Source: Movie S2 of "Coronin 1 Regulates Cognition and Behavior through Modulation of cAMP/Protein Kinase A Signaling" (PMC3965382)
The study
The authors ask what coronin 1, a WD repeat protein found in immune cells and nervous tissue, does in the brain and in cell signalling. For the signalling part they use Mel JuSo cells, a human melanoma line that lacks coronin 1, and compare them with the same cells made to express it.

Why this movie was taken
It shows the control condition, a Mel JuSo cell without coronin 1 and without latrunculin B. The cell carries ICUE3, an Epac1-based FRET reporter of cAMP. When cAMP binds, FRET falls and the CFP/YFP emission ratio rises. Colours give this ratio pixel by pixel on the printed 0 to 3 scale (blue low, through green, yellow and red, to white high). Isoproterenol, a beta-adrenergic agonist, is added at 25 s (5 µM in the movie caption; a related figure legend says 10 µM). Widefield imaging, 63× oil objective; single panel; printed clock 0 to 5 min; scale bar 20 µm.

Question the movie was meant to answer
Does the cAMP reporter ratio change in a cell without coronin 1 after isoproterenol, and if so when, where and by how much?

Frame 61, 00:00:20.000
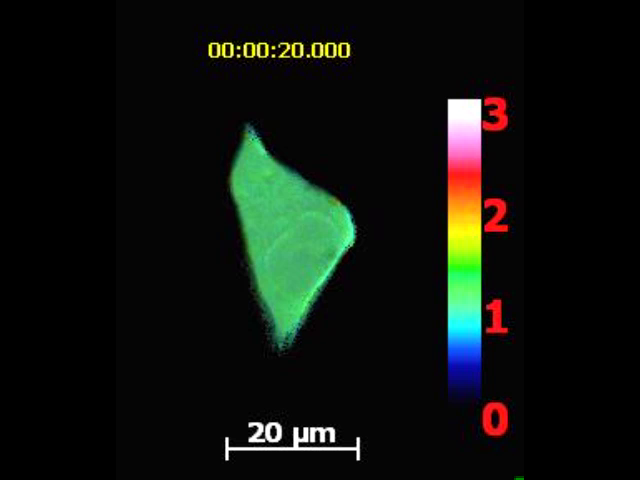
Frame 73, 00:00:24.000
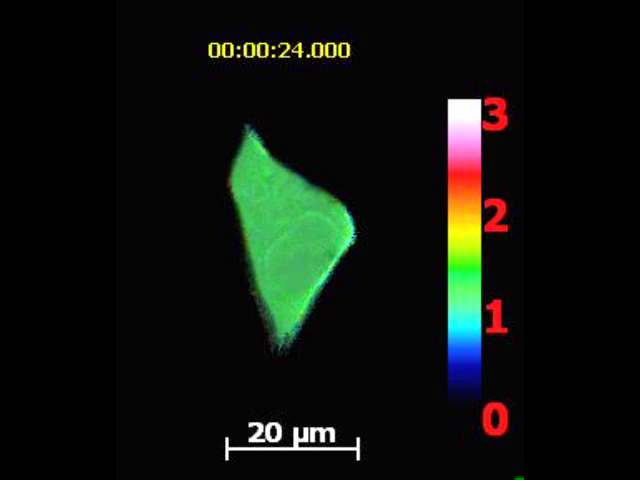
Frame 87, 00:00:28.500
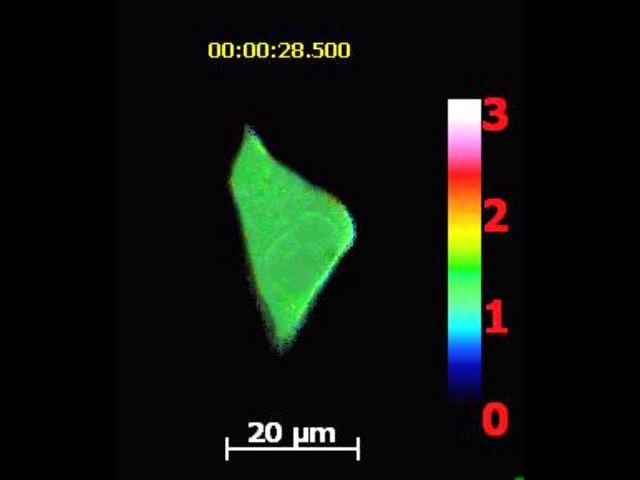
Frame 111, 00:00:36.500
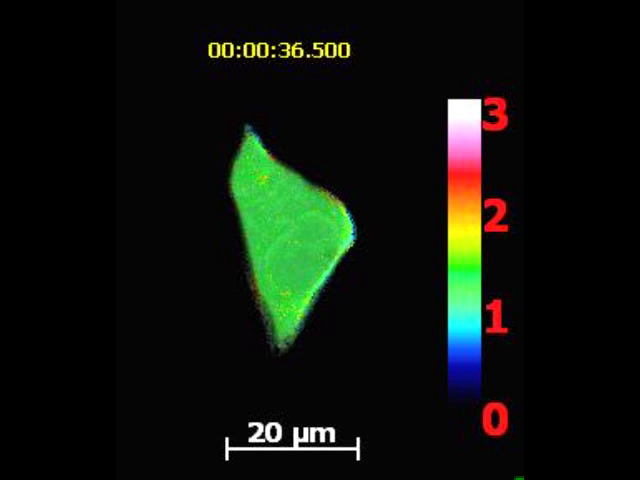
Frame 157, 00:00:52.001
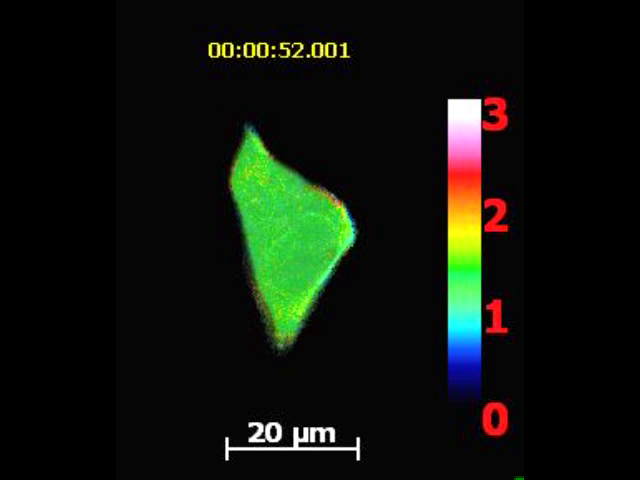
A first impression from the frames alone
The cell without coronin 1 still mounts a sustained cell-wide cAMP reporter response. Seen in frames: the display shifts from a uniform value near 1.0 to a higher one throughout the cell and stays there. The notes measured about 1.33 at plateau, about 40% of the rise in the Movie S1 cell. Known: ICUE3 ratio rises when cAMP binds. Inference: the receptor-Gs-cyclase path is probably weaker here, not absent, so coronin 1 might scale its gain and not act as an on/off requirement. The slow display scale of 0 to 3 makes this rise easy to overlook. Different sensor levels, receptor numbers or phosphodiesterases in one cell of each kind could also explain it.

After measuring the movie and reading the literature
Cells without coronin 1 still respond, more weakly
One melanoma cell lacking coronin 1 still shows a lasting, cell-wide rise of its cAMP sensor around isoproterenol addition, about two fifths as large as in the one filmed cell with coronin 1, and the paper itself plots this.

First, what is missing: no vehicle, receptor-block, dead-sensor or raw-channel record exists among the movies, and the rise in this movie starts at 17 s on its clock, 8 s before the stated addition. The movie alone therefore cannot prove an agonist response.

What is seen is clear. In the one cell filmed, the sensor ratio is flat for 15 s, climbs to a normalised 1.34 and stays there. Nucleus (1.30) and cytoplasm (1.33-1.47) both take part. Different smoothing leaves this unchanged, and the colour bar decodes itself almost without error. The cell hardly moves and there is no steady drift that would suggest bleaching. In the coronin 1 cell of Movie S1 the same measure gives 1.89, so the control rise is 38% of it. A sudden step at 268.7 s involves 93% of core pixels and I do not treat it as biology.

The response repeats only partly. The second coronin-negative cell, with latrunculin, rises in its centre but only to 1.05 over the whole cell; its coronin 1 partner reaches 1.45. So a cell-wide sustained rise is seen in 1 of 2 coronin-negative cells. Onsets scatter from 17 to 44 s across the four movies, which fits loosely timed addition or mixing (inference) better than a pre-agonist event.

The reading as a weaker but present receptor-Gs-cyclase response rests mainly on the paper's other data. Its control mean trace reaches about 1.33, ELISA rises in control cells, receptor levels are alike, and cholera toxin drives both cell types similarly. A strict on/off role in this line is contradicted. Calling it a gain is inference: control cells reach about 10% of the coronin 1 level in Figure 5A but about 37% in Figure 6E after rolipram, and unstimulated levels already differ about sevenfold. Phosphodiesterases are not among the components shown. In coronin 1-null neurons the residual is far smaller, so I claim nothing beyond Mel JuSo cells.

The paper already shows all of this: the text says severely reduced, not absent, Figure 5B draws the plateau, and Figure 5C shows this cell. Isoproterenol also raises cAMP in mouse B16F10 melanoma, there transiently and blocked by propranolol (PMC9100920). The finding is real, ordinary and already plotted.

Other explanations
1. Handling, optical or focus change, not cAMP (about 8%). FOR: early onset; sudden step at 268.7 s; no vehicle. AGAINST: stable cell, smooth saturating course, population trace and ELISA agree.
2. Spontaneous or flow-triggered cAMP rise before agonist (about 8%). FOR: onset 17 s here and 21 s in S4, both coronin-negative cells. AGAINST: S1 and S3 scatter too (24, 44 s), which suggests loosely timed addition or mixing; the Fig 5B control mean turns up near 25 s.
3. Bleaching or photoconversion (about 2%). AGAINST: flat for 15 s, then a fast onset and plateau; S1 flat after 100 s.
4. Size difference due to sensor level, receptor or phosphodiesterase of one cell each. It cannot be excluded for this pair. AGAINST as the whole cause: population trace and ELISA. Phosphodiesterases are not among the components shown in Fig S8, so that route is open.

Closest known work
PMC3965382 (opened): same cell, stimulus and result, with population trace and ELISA; it stresses the reduction rather than the residual. Nothing substantial is left as new.
PMC9100920 (opened): isoproterenol raises cAMP in B16F10 melanoma, blocked by propranolol and ICI 118,551. Differs: mouse line, luciferase sensor, no coronin test, and the response is transient (back to rest within minutes), whereas here it lasts to 5 min.
PMC3475707 (abstract only): transient Epac1-camps response after an isoproterenol pulse in rat smooth muscle.

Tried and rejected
Edge colours as membrane-local cAMP: set aside, since small shifts against frame 1 can produce opposite red and blue rims. Display brightness as a CFP proxy: it rises 16% with the ratio, compatible with donor dequenching, but the display weighting is unknown. A small S4 mask (126 px, 1.03) was replaced by whole-cell and centre masks. Fig 5B could not be digitised; figure values are read by eye.

